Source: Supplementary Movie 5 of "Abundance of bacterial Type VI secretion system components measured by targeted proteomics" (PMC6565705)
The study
The authors measure copy numbers of Type VI secretion system (T6SS) proteins in three bacterial species by mass spectrometry, and film T6SS sheath assembly in live cells. The T6SS is a contractile machine that bacteria use to deliver effectors into neighbouring cells. TssE is a baseplate component; VasX is a secreted effector.

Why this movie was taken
It is the complementation test for a Vibrio cholerae strain deleted for both tssE and vasX. One gene is put back, expressed from an arabinose-inducible promoter: tssE in the left panel, vasX in the right panel. All cells carry TssB-msfGFP (green), a fluorescent fusion to a sheath subunit, whose localization is used to monitor sheath assembly. Cells were grown with 0.03% arabinose at 37 °C to OD600 about 1.2–1.5, concentrated and imaged on a thin pad by fluorescence microscopy. Images are 10 s apart for 5 min; the printed clock is min:s. Each panel is 52 × 52 µm; scale bar 5 µm.

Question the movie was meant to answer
In cells lacking both genes, what does expressing either tssE or vasX alone do to sheath assembly, and how do the two strains compare?

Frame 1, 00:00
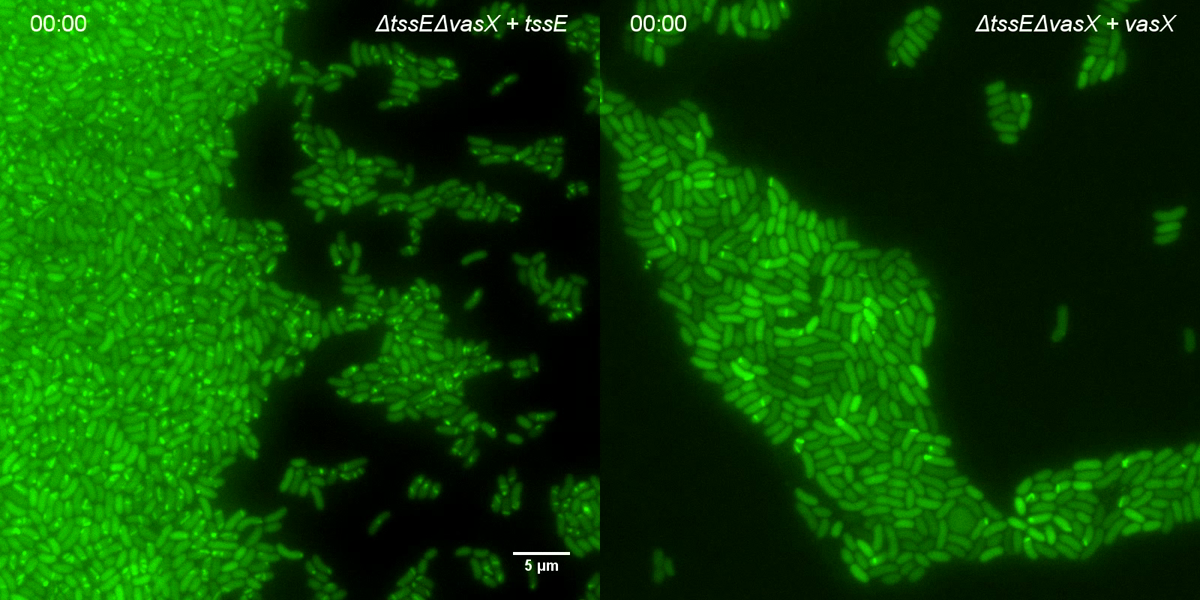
These Vibrio cholerae cells carry the T6SS, a spring-loaded injector. In the normal machine, known from other work, a membrane-anchored baseplate that includes TssE starts a sheath of TssB/TssC around an Hcp tube tipped with a spike. The sheath extends across the cell, then contracts within milliseconds, driving tube, spike and effectors such as VasX outward. ClpV then dismantles the contracted sheath, recycling its subunits. TssB-msfGFP therefore reports free subunits as a diffuse cytoplasmic glow and polymerised sheath as bright foci or rods. The test is whether cells lacking both the baseplate part and the effector regain sheath assembly when given back only one.

At the start, the two strains already differ. Many cells with tssE restored hold compact foci or short bars of TssB, in the dense layer and in small clusters alike, so much of the population seems to build sheaths without VasX. Cells with vasX restored keep TssB mostly diffuse, with only scattered bright spots, so they make the subunit but rarely concentrate it. Their glow varies from cell to cell, probably reflecting subunit level rather than assembly. One frame cannot separate extended sheaths, contracted sheaths and inert aggregates; turnover over the coming minutes should.

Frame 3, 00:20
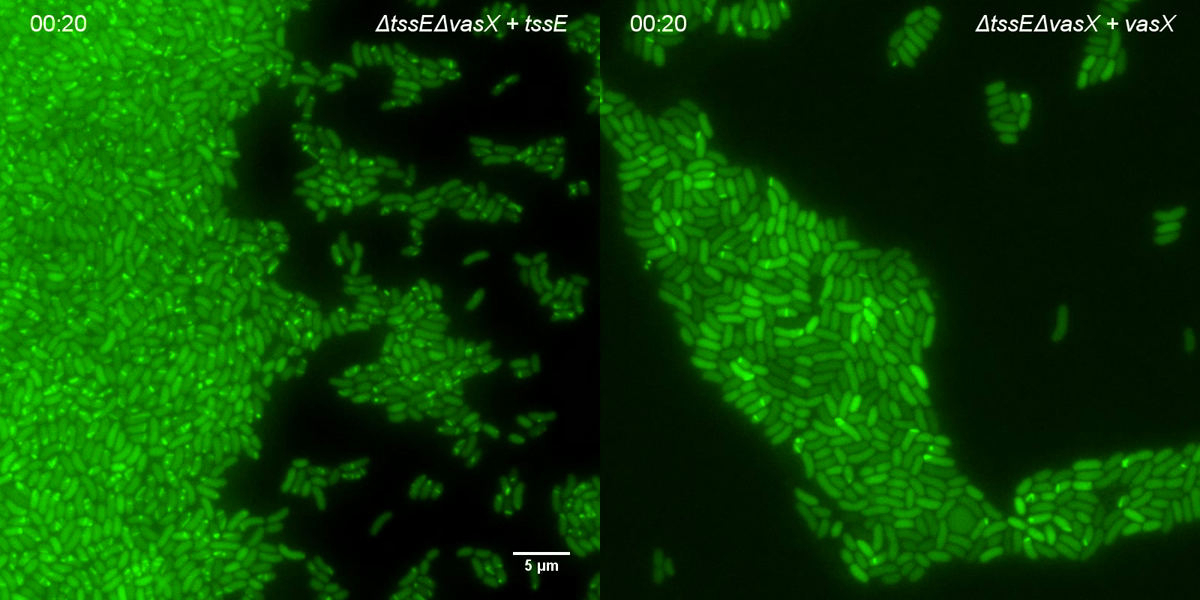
The cells given back tssE are turning their sheaths over, which argues against most of their foci being inert aggregates. The cells barely move, yet within 10 to 20 s TssB redistributes inside many of them: some foci fade, others appear or lengthen into short bars, and neighbouring cells change independently. Bleaching would dim everything together, so this mix of gains and losses points to polymerisation and disassembly from a shared subunit pool. Known from other work, a V. cholerae sheath extends in roughly 20 to 30 s and ClpV needs tens of seconds to dismantle it after contraction, so the pace fits. Contraction itself is far too quick to catch at 10 s intervals, so firing is inferred.

The vasX-restored cells hardly change. TssB stays diffuse, and nearly all of the few bright spots remain in the same cells. In one cell at the edge of the group, though, a bright body has lost much of its TssB by 00:20, so not every spot is inert. Without TssE, sheath initiation is evidently rare; aggregates, stalled sheaths and slow sheaths cannot yet be told apart.

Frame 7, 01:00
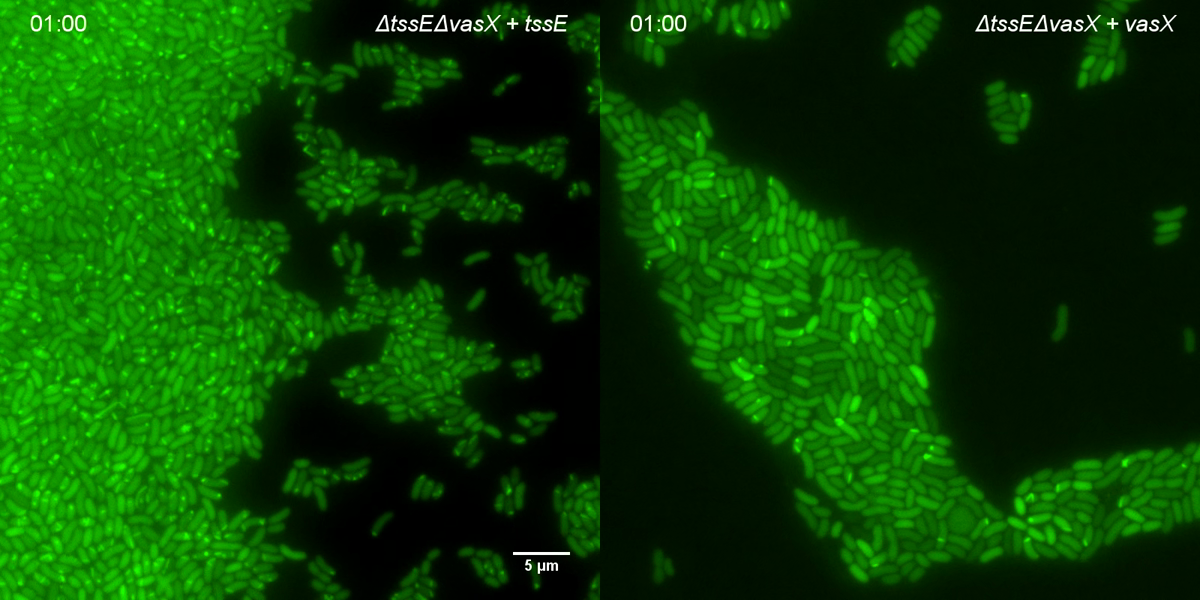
The tssE-restored cells keep assembling new sheaths, and one can be followed as it grows. In the dense layer, TssB extends from a focus near one end of a long cell: the thin, straight rod is about 1.1 µm long at 00:30, 1.6 µm at 00:40 and 2.3 µm at 01:00, when it spans most of the cell. That is about 40 nm per second, close to the 38 nm per second measured in wild-type V. cholerae (PMC5511345). A neighbouring cell holds a second long rod, already well extended at 00:20. Elsewhere, short compact bars and foci fade or are replaced, probably contracted sheaths being dismantled by ClpV, which returns subunits to the pool. Many cells show no structure at a given moment, so assembly is intermittent and out of step.

VasX is therefore dispensable for building full-length sheaths here; probably other effectors still load the spike.

The vasX-restored cells show no comparable long rods, and most of their spots persist in the same cells. A few cells do polymerise TssB, however: one gains a short bar by 00:40 that stays, and another forms a bar across its width at 00:40 to 00:50 that is a compact spot by 01:00. Sheath assembly without TssE thus seems rare rather than absent.

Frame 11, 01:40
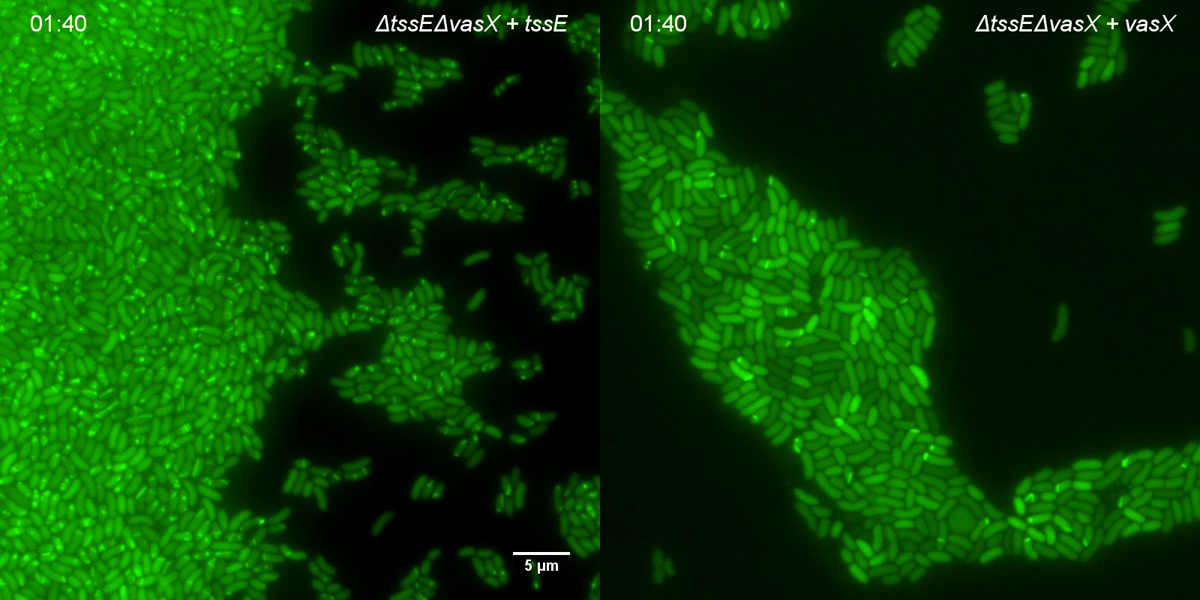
The tssE-restored cells appear to be near steady state, with new sheaths assembling about as fast as old ones are dismantled. Foci and short bars keep fading in some cells and appearing in others, yet the population still carries many of them and shows no obvious net rise or fall. Subunits released from spent sheaths probably feed the new ones.

Not all sheaths cycle at the same pace. In the dense layer, at least two thin TssB rods already extended at 01:00 still span much of their cells at 01:40. Contraction would have shortened them to roughly half their length, and rebuilding takes longer than the gap between images, so these are probably the same unfired sheaths. The wait before firing can therefore reach at least 40 s, either because a trigger is missing or because these sheaths are stalled.

The vasX-restored cells go through the same steps, but only in scattered cells. The compact spot that replaced a bar at 01:00 fades away by about 01:30, the order expected of a sheath that contracts and is then dismantled. Another cell gains a new bright spot at 01:10 that stays, and a third cell's bright body abruptly changes orientation at 01:20. Most other spots persist unchanged, so VasX lets sheaths start now and then but does not replace TssE in making this frequent.

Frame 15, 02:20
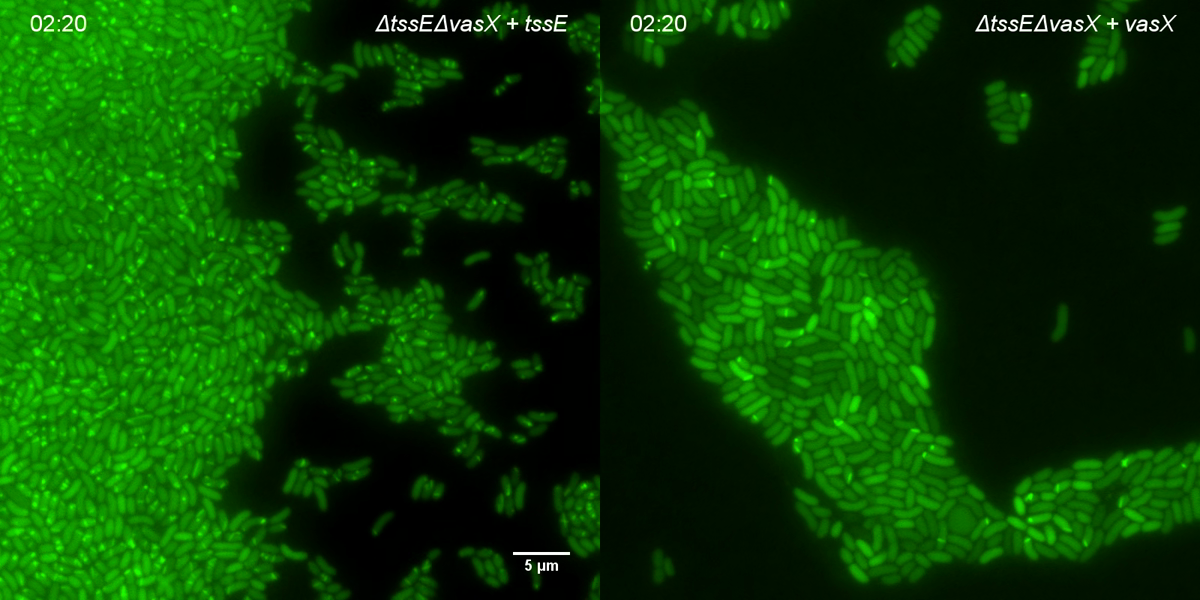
The tssE-restored cells sustain sheath turnover, but a few sheaths sit outside the fast cycle. In the dense layer, the two thin TssB rods already extended at 01:00 still span most of their cells at 02:20, so they have probably stayed unfired for at least 80 s. A long wait for a trigger remains possible, but a stall becomes more plausible, perhaps through a faulty attachment to the baseplate or envelope; these frames cannot tell which. Meanwhile, a bright short bar at the layer's edge fades over about 20 to 30 s while foci brighten in nearby cells, a pace that fits ClpV dismantling spent sheaths and subunits being reused. So the few slow sheaths have not halted cycling in the rest of the population.

The vasX-restored cells are quieter in this interval. Their TssB remains largely diffuse and most bright spots stay in the same cells. The body that changed orientation at 01:20 shrinks, as a spent sheath would under ClpV, and one cell gains a fresh spot at 02:20. The long life of most spots suggests that a sheath built without TssE usually waits far longer before changing than those of the tssE-restored cells.

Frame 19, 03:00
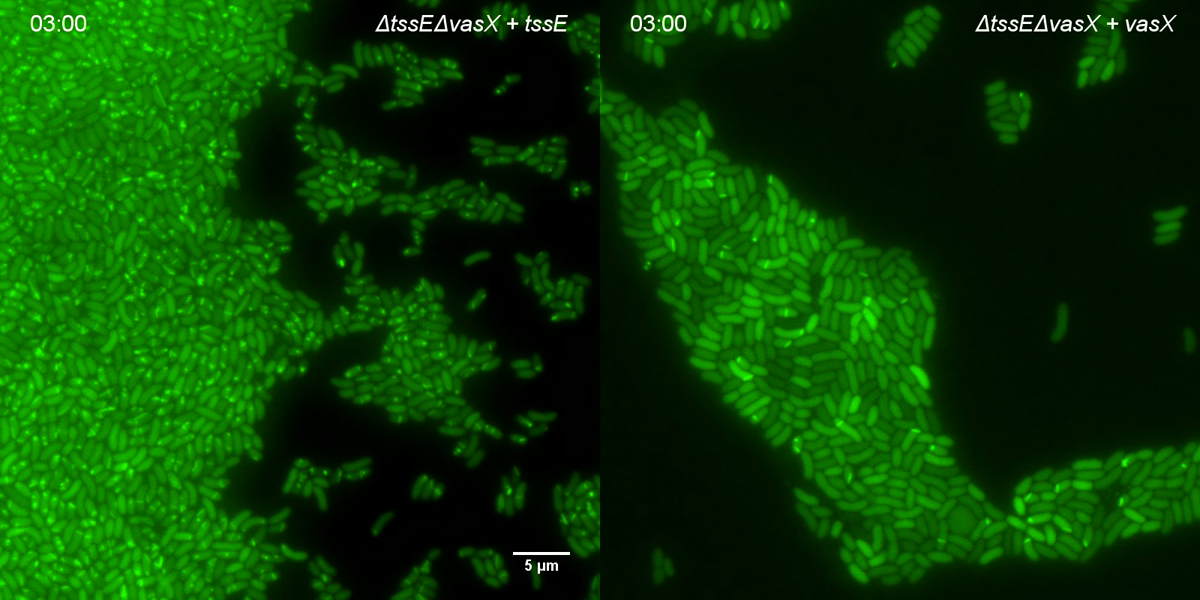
The tssE-restored cells are still starting new sheaths, and they do so even where they have few neighbours. In the small clusters beyond the dense layer, cells whose TssB was largely diffuse at 02:20 have bright foci by 02:40 to 02:50, and several of these foci remain at 03:00. A nearly isolated cell with one polar focus gains a second. Crowding is therefore not needed to begin assembly, which fits other work showing that V. cholerae fires without waiting for an attack, unlike Pseudomonas aeruginosa.

The two slow sheaths have probably fired at last. Between 02:30 and 02:40 each rod shortens, thickens or brightens, and lies at a new angle: one goes from about 2.4 to 1.9 µm, the other from about 2.25 to 1.9 µm. This is less than the halving expected of full contraction, so they may have contracted incompletely or bent as they did. Having waited at least 90 s, they were slow rather than permanently stalled.

In the vasX-restored cells, two short bars that had not changed since 00:00 do the same. One, in a small cluster, turns compact at 02:50 and is shrinking at 03:00; another, in the main group, brightens and shifts within its cell. These spots therefore include extended sheaths that wait minutes before they contract.

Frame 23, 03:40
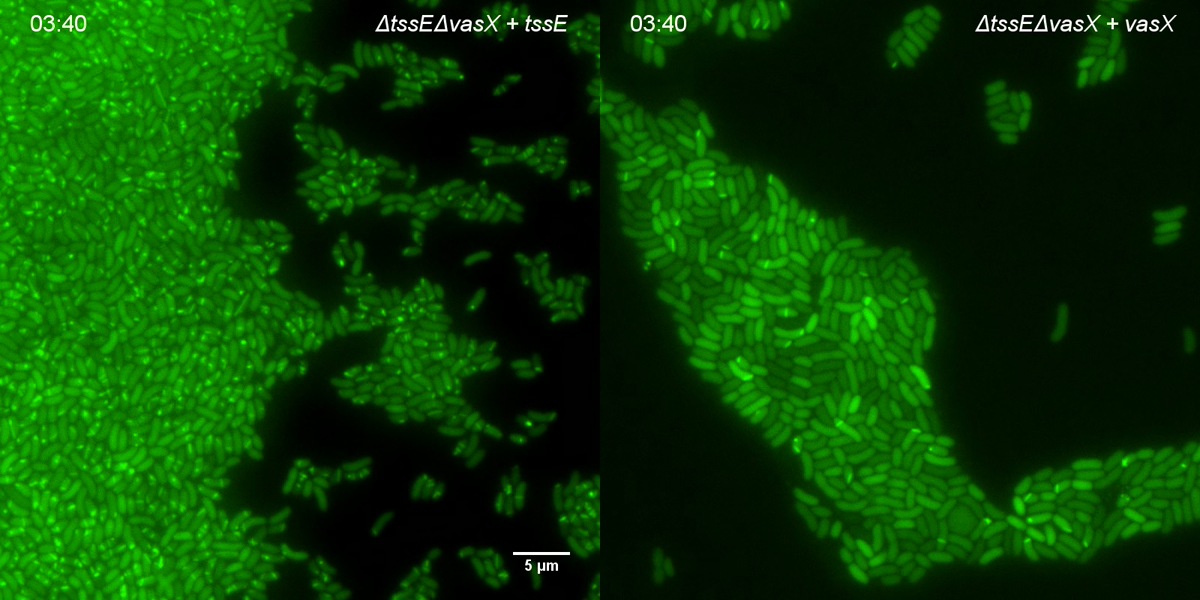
The tssE-restored cells keep cycling, and the two slow sheaths are now being dismantled. In the dense layer, the bodies left after their shortening at 02:40 are still bright at 03:10, break into pieces by 03:20 to 03:30 and have lost their rod form by 03:40. That is 40 to 60 s after the probable contraction, a pace expected of ClpV, so a long wait before firing does not stop a sheath from being recycled.

Nearer the layer's edge, another cell holds a thin sheath of about 2 µm that had reached this length by 02:50 and remains extended at 03:40. It too is waiting, for at least 50 s so far. Full-length assembly therefore continues more than three minutes in.

The vasX-restored cells finish dismantling the sheaths that changed at 02:50. The one in the small cluster is gone by about 03:30, and the other shrinks to fragments by 03:40. A polar spot that had been steady since 00:00 becomes a larger bright body at 03:40, probably another contraction, and a very bright cell gains a new bar at 03:40. So both loss and fresh assembly occur without TssE, although in few cells, while most other spots persist.

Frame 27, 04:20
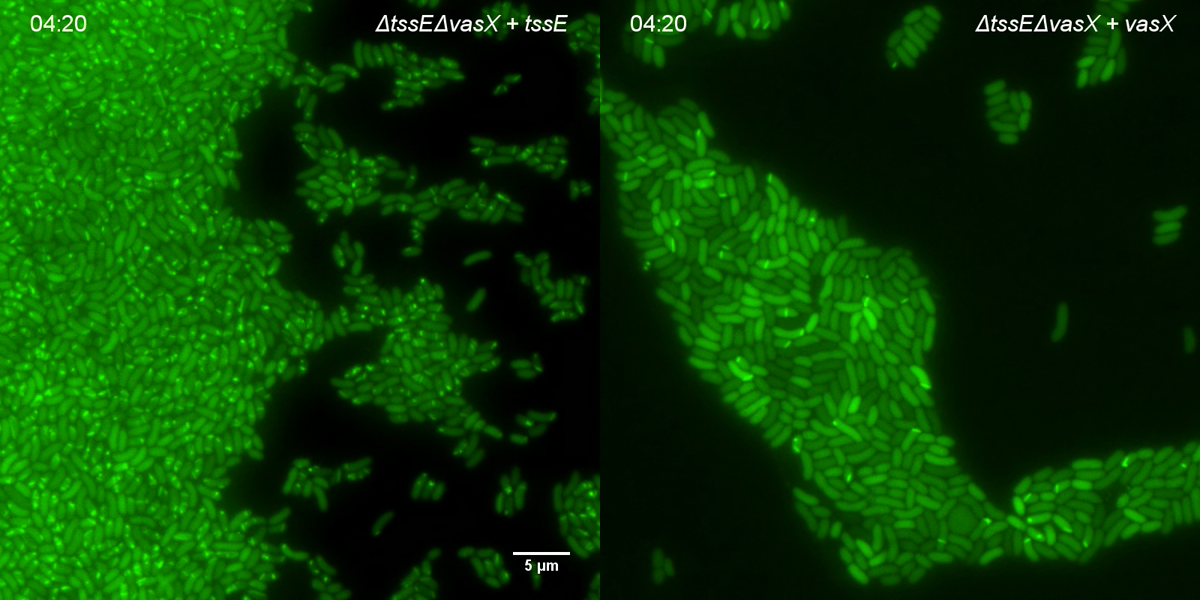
The tssE-restored cells are still cycling their sheaths after four minutes, with no fall in the number of structures. Near the layer's edge, the extended sheath noted at 03:40 has probably fired. It is still about 2 µm long at 03:50, but by 04:00 it has become a body of about 1.4 µm, tilted and more than twice as bright at its peak, as expected when the same subunits are packed into a shorter sheath. It keeps this form to 04:20, so ClpV has not yet broken it down. The sheath had stayed extended for about 60 s. Around it, foci fade in some cells and brighten in others. Such sustained turnover requires ClpV to keep spending ATP to free subunits, and suggests that restored TssE supports repeated baseplate assembly rather than a single burst.

The vasX-restored cells give a clear parallel. A thin bar across one cell, unchanged from 00:00 to 03:40, is a compact, much brighter spot at 03:50 and then dwindles; the polar body of 03:40 has nearly faded by 04:20. Other V. cholerae work saw no contractile sheaths in baseplate mutants, including one lacking TssE (PMC7545191), but this study's companion movie of cells lacking only TssE shows similar rare structures. The double mutant filmed there has none that change, so VasX probably permits these rare sheaths.

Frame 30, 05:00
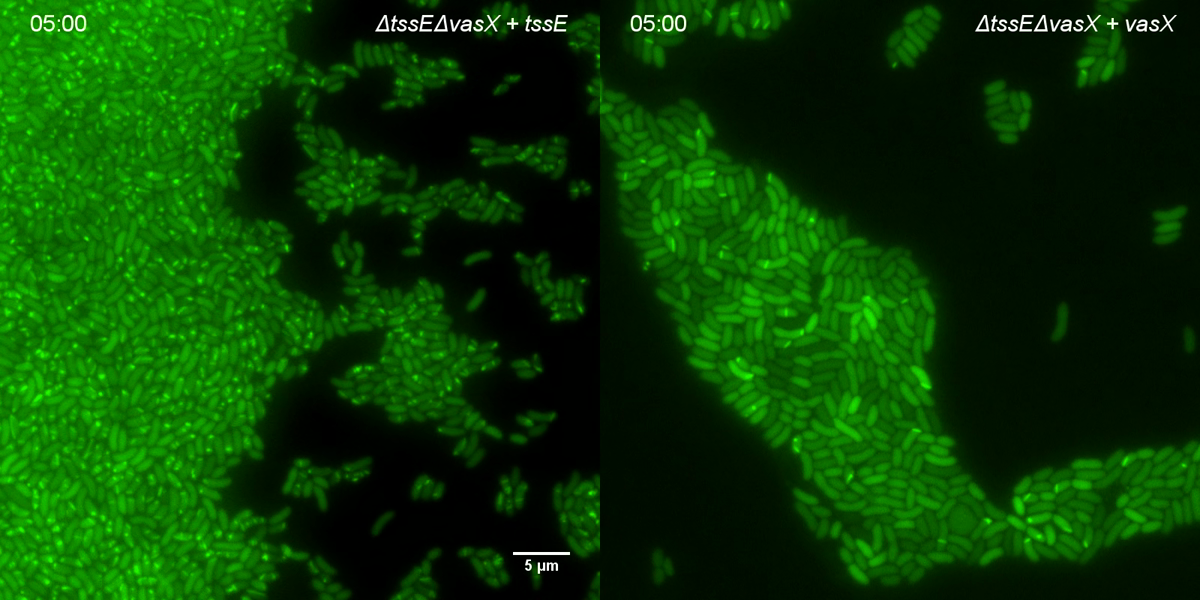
The tssE-restored cells are still firing and rebuilding sheaths at five minutes. Near the layer's edge, the shortened TssB body seen at 04:20 breaks into pieces at 04:30, is reduced to small remnants by 04:40 and is gone at 05:00. This completes a cycle followed in one cell and fits ClpV dismantling over tens of seconds after the contraction. Deeper in the layer, another cell's thin rod, discernible since about 03:50, is still extended at 05:00, so assembly has not run down.

The vasX-restored cells keep TssB mostly diffuse, and many of the original spots are still there. The compact spot left by the bar that changed at 03:50 has now vanished, another old spot shrinks away by 05:00, and new spots arise in two cells at 04:30 and 05:00. Rare assembly and dismantling thus continue to the end.

Restoring TssE is enough for frequent, repeated sheath assembly without VasX. VasX does not match this, but it seems to let a few sheaths start without TssE, perhaps by stabilising the spike and baseplate it is loaded on. TssE then makes initiation efficient and the wait before firing shorter. The movie does not measure effector delivery, so sheath dynamics here need not mean full killing activity.

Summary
The Vibrio cholerae T6SS is a reloadable injector. In other work, a baseplate containing TssE starts a TssB/TssC sheath, which extends, contracts to expel tube, spike and effectors, and is then recycled by ClpV. TssB-msfGFP is diffuse as free subunits and bright when concentrated in a sheath or aggregate.

Cells with tssE restored held many foci and short bars at 00:00, and TssB redistributed within 10–20 s throughout. One rod grew to about 2.3 µm by 01:00 at about 40 nm per second. It and a neighbour stayed extended until 02:30, had shortened by 02:40 and had fallen apart by 03:40. A third was extended from 02:50 to 03:50, shorter and brighter at 04:00, and gone by 05:00. Contraction itself was not caught.

Cells with vasX restored kept TssB mostly diffuse, with a few spots. Most persisted, but some appeared, and some bars unchanged for minutes turned compact and then faded, at 02:50 and 03:50 for example.

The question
Restoring tssE alone supports frequent, repeated sheath assembly, so VasX is not required. Restoring vasX alone gives only rare, slow assembly: spots changed at more than ten times fewer places per area of cells over five minutes. Rare is not none. In the study's companion movie at similar density, the uncomplemented double mutant showed no changing spots, whereas cells lacking only TssE resembled the vasX-restored cells. VasX therefore probably helps sheaths start when TssE is missing. Assembly in small clusters shows that crowding does not explain the difference.

The answer is partial on finer points. The comparison strains were filmed separately, and wild type carried many more foci than the tssE-restored cells, as expected if VasX also helps when TssE is present. In other work, losing vgrG1 and vasX cut sheaths per cell about threefold (PMC5511345). The movie does not confirm expression levels or measure secretion or killing.

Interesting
First, some tssE-restored sheaths wait 60 to 90 s fully extended before shortening, while others turn over faster. They may lack a firing trigger or be poorly anchored. I am confident of the wait, not the cause. Faster imaging with labelled baseplate and ClpV, at several arabinose doses, would test this.

Second, sheaths made without TssE can wait two to four minutes, yet then turn compact and disappear over about 40 to 60 s. TssE may thus affect both starting and firing, since it is thought to join the first sheath ring to the baseplate (PMC5813253). Many spots never changed and could be waiting sheaths or aggregates. Longer filming with ClpV labelled, and a strain lacking TssC, would separate these.

Third, vasX-restored neighbours differ in diffuse TssB signal, yet even the brighter cells mostly lack sheaths. Subunit supply may therefore not limit assembly, whereas baseplate initiation does. This is a tentative reading, since cell thickness and focus also affect brightness. Titrating TssE or VasX expression while counting sheaths per cell would test whether the two baseplate-linked proteins can substitute for each other.

